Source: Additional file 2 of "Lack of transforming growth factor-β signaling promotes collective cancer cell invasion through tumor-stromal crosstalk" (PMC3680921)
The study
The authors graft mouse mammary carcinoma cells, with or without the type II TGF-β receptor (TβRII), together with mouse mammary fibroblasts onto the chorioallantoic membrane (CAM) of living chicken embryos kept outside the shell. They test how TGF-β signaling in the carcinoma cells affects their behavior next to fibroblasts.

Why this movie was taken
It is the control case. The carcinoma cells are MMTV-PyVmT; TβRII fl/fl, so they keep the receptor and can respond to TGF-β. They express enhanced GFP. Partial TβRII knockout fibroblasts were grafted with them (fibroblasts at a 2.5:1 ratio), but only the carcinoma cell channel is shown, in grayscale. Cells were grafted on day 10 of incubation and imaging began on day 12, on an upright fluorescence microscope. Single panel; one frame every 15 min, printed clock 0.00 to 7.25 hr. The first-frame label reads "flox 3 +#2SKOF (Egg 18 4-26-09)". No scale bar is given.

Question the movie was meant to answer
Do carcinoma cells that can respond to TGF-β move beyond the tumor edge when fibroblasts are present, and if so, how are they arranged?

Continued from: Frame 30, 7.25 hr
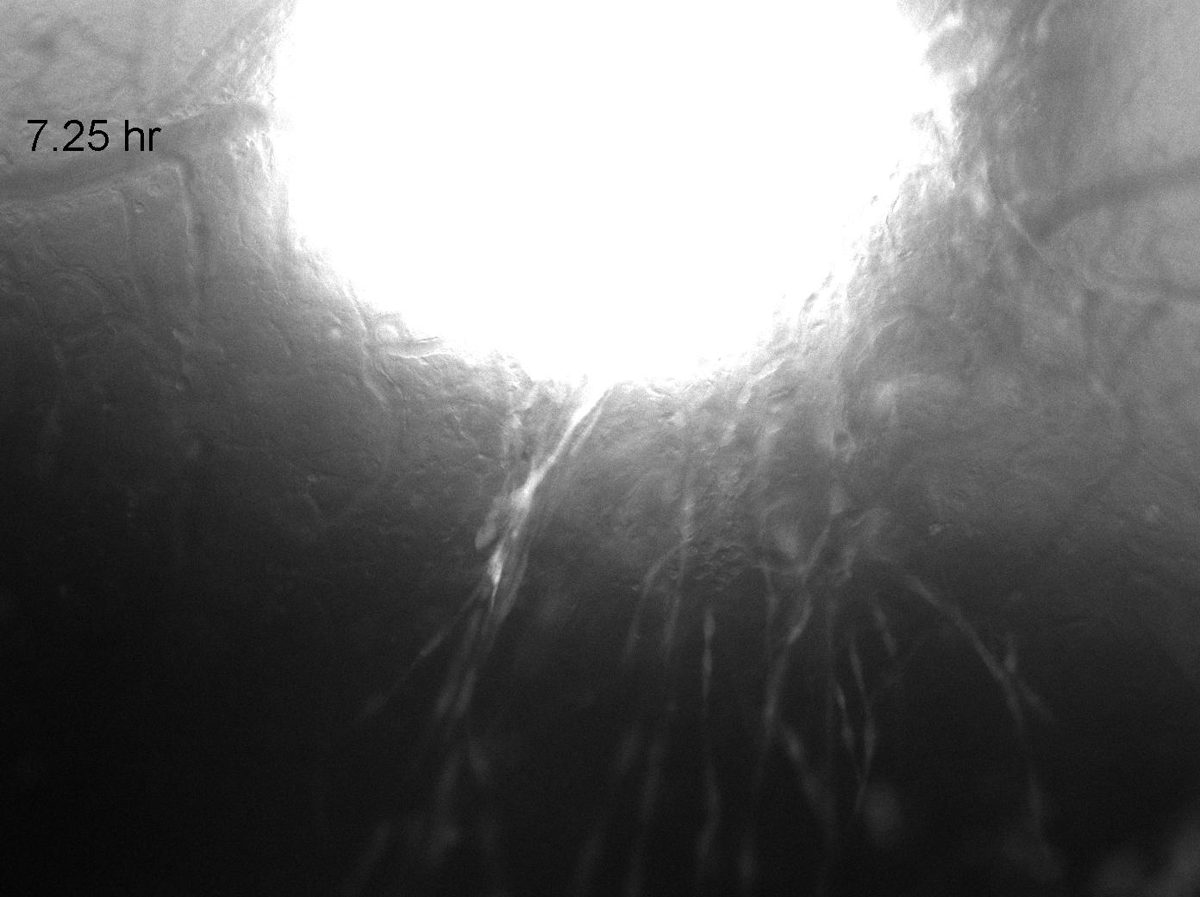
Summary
EGFP-labelled mammary carcinoma cells that keep TβRII grow as a dense tumor on the living CAM. By 0.00 hr, two days after grafting, many already lie beyond its edge in thin files of spindle-shaped cells: a cord rooted at the margin and branching strands nearby. The paths last to 7.25 hr, but the cells in them migrate, divide and die.

Against the drifting membrane, the cord's bright bodies stay put. A slender cell, at first a process on the cord's flank, slides out during 1.75 to 3.75 hr and steps farther by 5.75 hr. In the outer cord, two cells move outward past a nearly still neighbour, mostly between 2.75 and 4.75 hr. In another strand the outer cell advances roughly two body lengths after 1.25 hr.

At least six cells round, become two bodies and respread along their strand, beginning with one round at 0.00 hr; the clearest are on the arching branch and beside the cord at 6.25 to 7.25 hr. One isolated cell fragments between 1.25 and 2.50 hr.

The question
Yes. Receptor-competent carcinoma cells lie well beyond the tumor edge, and some move farther out during imaging. They are arranged as narrow files, end to end or side by side, with a few isolated cells, not as one broad advancing sheet. Neighbours move independently, gaps open between them, and one cell leaves the cord alone, so streaming of individual cells along shared tracks fits better than one cohesive group. Junctions cannot be seen, so some adhesion is possible. Most outward travel happened before imaging began.

In the companion movie of receptor-null cells, a broad multicellular wedge protrudes from the margin, with few isolated cells. That contrast is consistent with TGF-β signaling favoring looser, thinner invasion, but one movie of each cannot establish it. Fibroblasts are invisible and there is no fibroblast-free graft here, so their role cannot be assigned.

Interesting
1. Strands keep their paths while cells move along them at different times. The paths may be a lasting scaffold of aligned collagen or fibroblasts. Confidence is high for persistence and for movement of some cells, low for the cause. Second-harmonic imaging with labelled fibroblasts, then collagen crosslinking inhibition or fibroblast ablation, would test it.

2. Many divisions lie along the strand, and daughters often move apart in opposite directions, as beside the cord between 6.25 and 7.25 hr. Oriented division could lengthen strands and supply their outer cells. Confidence is high that several cells divide, low that this drives invasion. A nuclear H2B reporter imaged every 2–3 min in z-stacks, with a brief mitotic block, would test it.

3. The cell that left the cord migrated before it divided, and one daughter then moved back toward the cord, while a cell that was already isolated at 0.00 hr broke into sharp fragments by 1.75 hr. Single cells released from strands may thus proliferate, return or die. Confidence is high for the fragmentation, probably apoptosis, but very low for any general rule from one example of each. Tracking many single and strand cells in 3D with a caspase reporter would test whether contact or a track supports survival.

